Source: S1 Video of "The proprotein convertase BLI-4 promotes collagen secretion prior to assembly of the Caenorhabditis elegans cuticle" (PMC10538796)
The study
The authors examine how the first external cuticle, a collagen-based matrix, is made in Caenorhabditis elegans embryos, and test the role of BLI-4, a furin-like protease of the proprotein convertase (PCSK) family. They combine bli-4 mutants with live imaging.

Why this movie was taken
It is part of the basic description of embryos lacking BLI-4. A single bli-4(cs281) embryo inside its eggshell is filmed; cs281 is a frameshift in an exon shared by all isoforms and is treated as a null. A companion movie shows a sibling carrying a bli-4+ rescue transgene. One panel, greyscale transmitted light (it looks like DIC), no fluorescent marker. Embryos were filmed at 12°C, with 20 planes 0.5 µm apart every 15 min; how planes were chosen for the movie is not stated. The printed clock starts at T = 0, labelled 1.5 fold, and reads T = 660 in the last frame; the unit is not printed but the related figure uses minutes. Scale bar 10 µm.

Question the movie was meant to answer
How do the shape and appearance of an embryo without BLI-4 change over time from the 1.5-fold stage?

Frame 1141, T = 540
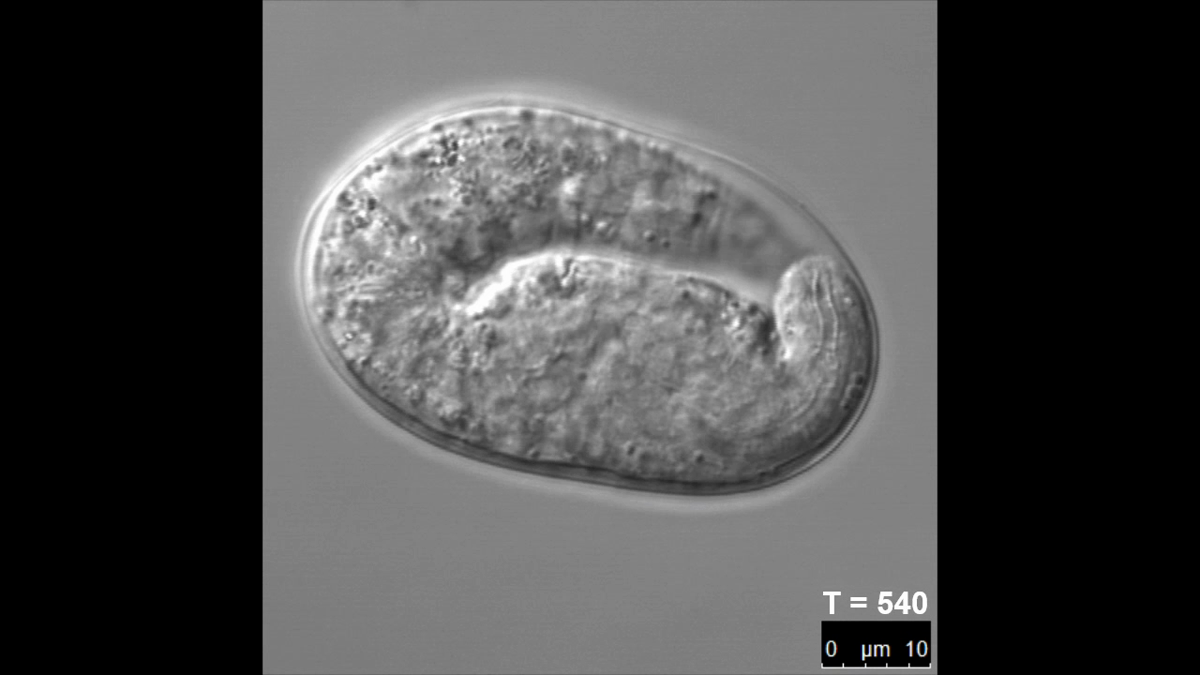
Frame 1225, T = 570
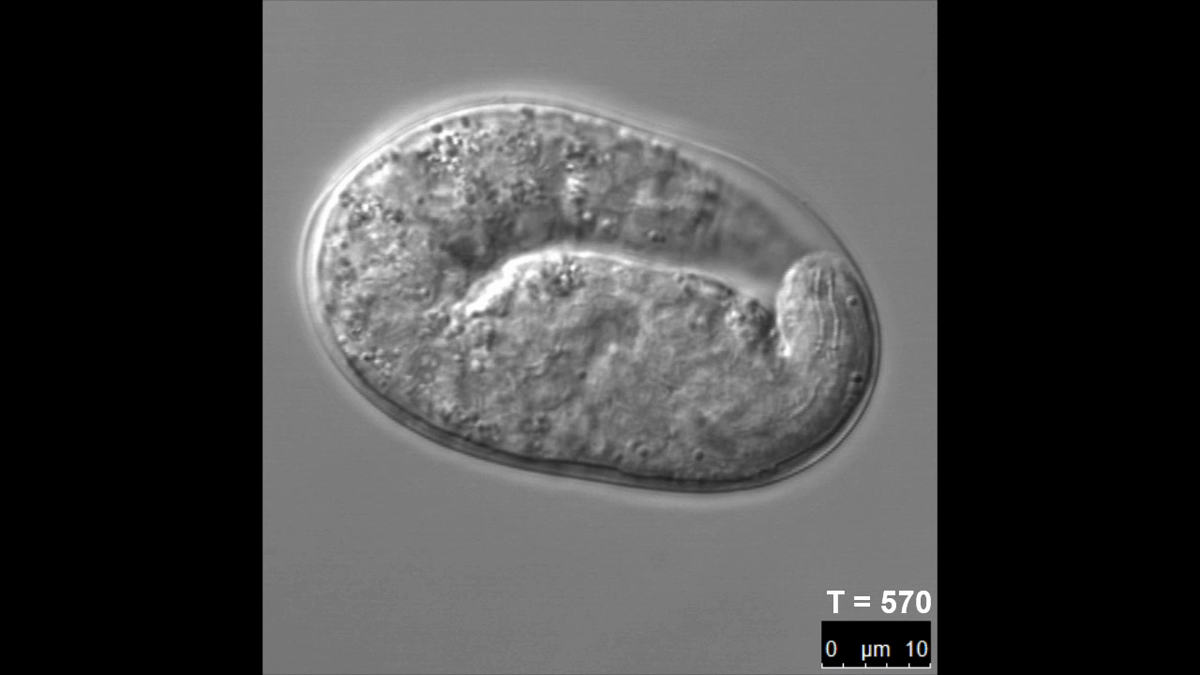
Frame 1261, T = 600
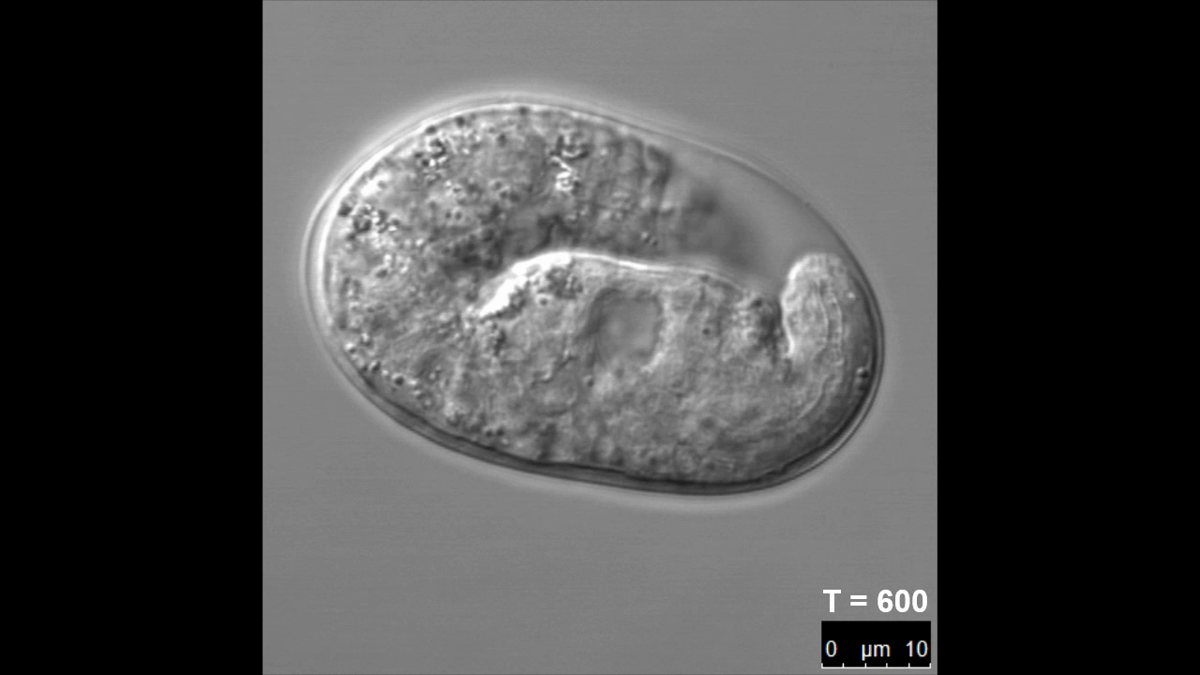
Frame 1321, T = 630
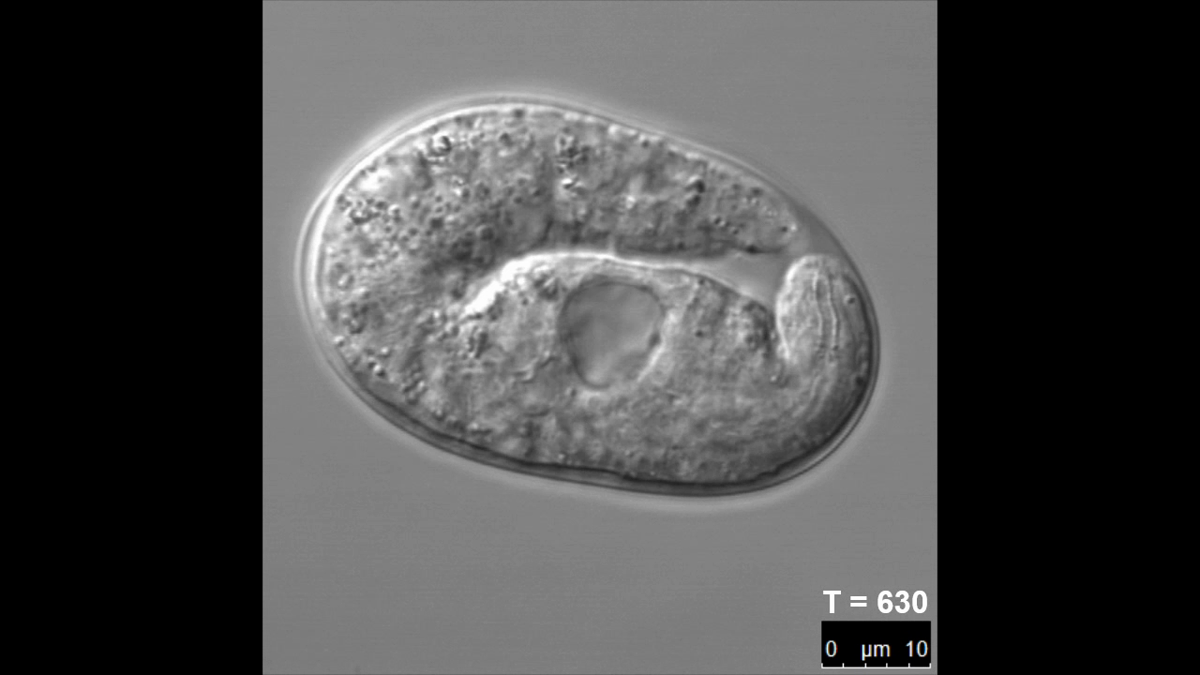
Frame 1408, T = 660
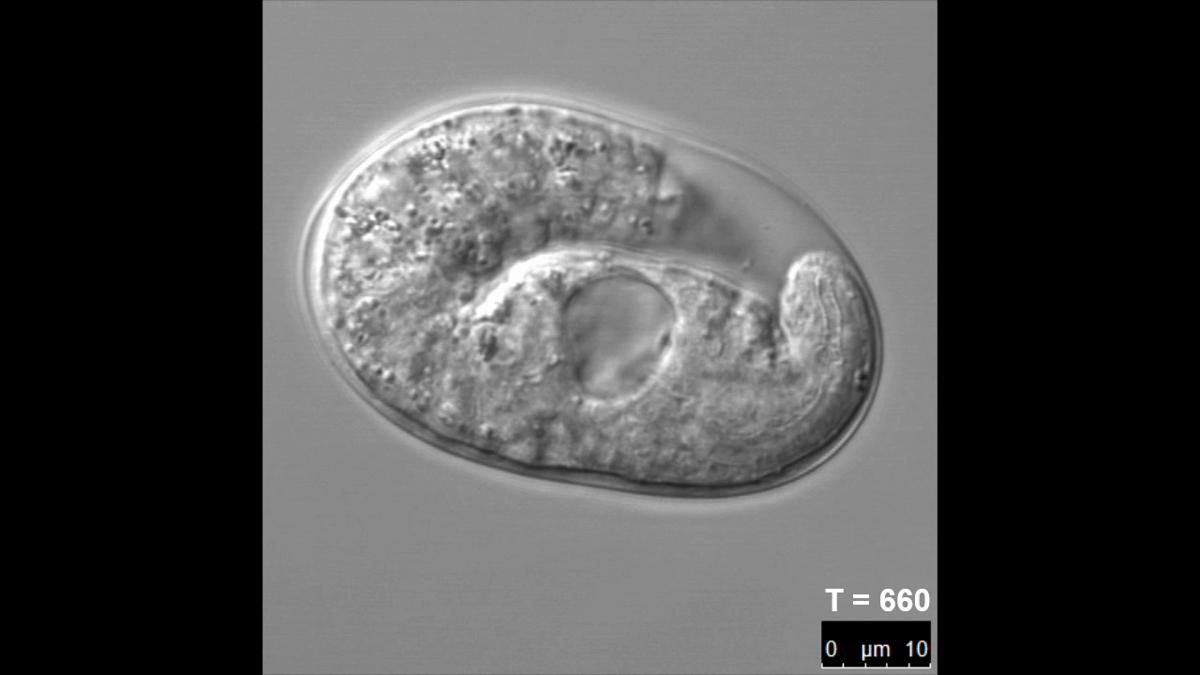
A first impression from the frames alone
A closed, granule-free compartment inflates late, long after shape is lost. Frames: a faint crescent at T=555-570 becomes a smooth oval at T=585, about 6 µm across at T=600, 9-10 µm at T=630 and about 11 µm at T=660. Nearby granules stay sharp, so focus alone is a poor explanation. Growth is fastest between T=615 and T=630, then slows. Thickening was already near its plateau by T=330, so the swelling is a separate, delayed failure and not part of the shortening. Established: blocked or poorly lined excretory tubes swell as fluid backs up. Inference: the duct, pore or canal lining fails without BLI-4 once the tube begins pumping. Pharyngeal or gut lumen, a vacuolated cell or pooled body-cavity fluid remain possible.

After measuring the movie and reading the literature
Late fluid bubble in worm embryo, already reported
In the one filmed worm embryo lacking the protease BLI-4, a smooth bubble swells beside the pharynx about ten hours in, long after the body has lost its shape; the paper itself marks it with an arrow and calls it a swollen excretory (kidney-like) tube.

A late bubble does form in the one mutant embryo filmed, but it is the paper's own finding, and what causes it was not tested here or in the parts of the paper read.

The movie is 45 stills, each held for 30 frames, and the walled space is present in all six from T=585 to T=660. On the ventral, cleft-facing side of the anterior limb there is only a crescent at T=540-570, then a smooth-walled round space of about 5.7 µm (T=585) reaching 11.5 µm (T=660) by hand reading. Fine texture in a fixed disc falls from 12.4 to 4.5 between T=570 and T=660, while four other discs do not fall with it.

The displayed plane changes between images, so I compared the tail end as a plane fingerprint. In the better-matched pairs the space still appears or grows: none at T=525 against 10.2 µm at T=630 (r=0.72), and 7.0 to 11.5 µm from T=600 to T=660 (r=0.71). The reader's fastest step, T=615-630, is poorly matched (r=0.43), so that rate claim fails. An automatic mask gave false patches at earlier times and a dip at T=645.

The rescued sibling shows no such space up to T=510 and has hatched by T=525. It therefore cannot serve as an age-matched control.

The best explanation is an excretory tube swollen with fluid. Position and form fit, bli-4 is expressed in duct and pore, and in let-653 mutants a like bubble was traced with junction markers and electron microscopy to a broken duct lumen. A vacuolated cell or other lumen is less likely but not excluded.

The paper says this directly. An arrow in Fig 4D, +12hr, marks 'excretory tube dilation' in what looks by eye like this embryo turned, Fig 4A marks another embryo, and the text calls such dilations 'occasional'. I found no growth curve or onset.

Timing is the only remainder. Retraction is reported at 220-330 min, hours before the bubble, whereas let-653 dilations start between early and mid 3-fold. NOAH-1, one pre-cuticle protein, looks normal in bli-4 nulls at +3 h, which is compatible with a late lining failure but does not examine the duct. A duct kinked by the collapsed body would look the same. Delay does not separate cause from consequence, and n is one. Duct and canal lumen markers from T=300 to T=660 in several embryos would decide.

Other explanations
1. Vacuolated or dying cell (about 7%). For: smooth rounded space in an arrested embryo. Against: 11 µm is large for one cell here; position; the paper's label. Not excluded by a marker.
2. Pharyngeal or gut lumen (about 4%). For: BLI-4 is seen in the foregut lumen. Against: the space is ventral and off-axis, with no continuity seen with the line in the snout.
3. Pooled body-cavity fluid (about 3%). Against: sharp, convex, closed outline.
4. Focus or plane artefact for existence (about 1%). Against: neighbours keep their texture; T=525 and T=630 are similar planes (r=0.72), one without and one with the space. It does affect onset and rate (T=615-630, r=0.43).
5. Dilation secondary to body collapse and not to a direct duct defect: a sub-case of the best explanation, untested, about as likely as a direct defect.

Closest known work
PMC10538796 (source, opened): same phenotype, allele, name and apparently the same embryo. What is left as new is only the size series in one embryo.
PMC4970718 (opened, passages): let-653 mutants; bubble in DIC beside the canal nucleus, starting near the duct-canal junction between early and mid 3-fold, severe by hatching, explained as fluid backing up behind a blocked duct. Same kind; differs in gene and in earlier onset.
PMC12848578 (opened, passages): lpr-1 mutants with large duct and canal dilations and little or no duct cuticle in L1. Same kind; other gene and stage.
PMC5769628 (abstract only): sheath proteins and elongation; no test of this point.

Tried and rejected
Focus or plane change as the cause of the space: rejected for existence, not for rate.
'Fastest growth T=615-630, then slows': not kept, planes poorly matched (r=0.43).
Full-size precursor before T=555: not seen in displayed planes; arcs at T=390-465 look like pharyngeal bulb outlines with granular contents (inference).
Automatic segmentation as a growth measure: false patches, under-filling and a dip at T=645.
Spherical volumes (98 to 806 µm³): not relied on, depth unknown.
Round object in the rescued embryo at T=510: lies between body loops, outside the head.
Searches on bli-4 and on collagen-mutant retraction returned no other report of excretory dilation in bli-4.
Not possible here: lumen markers, full z-stack, other mutant time-lapses.

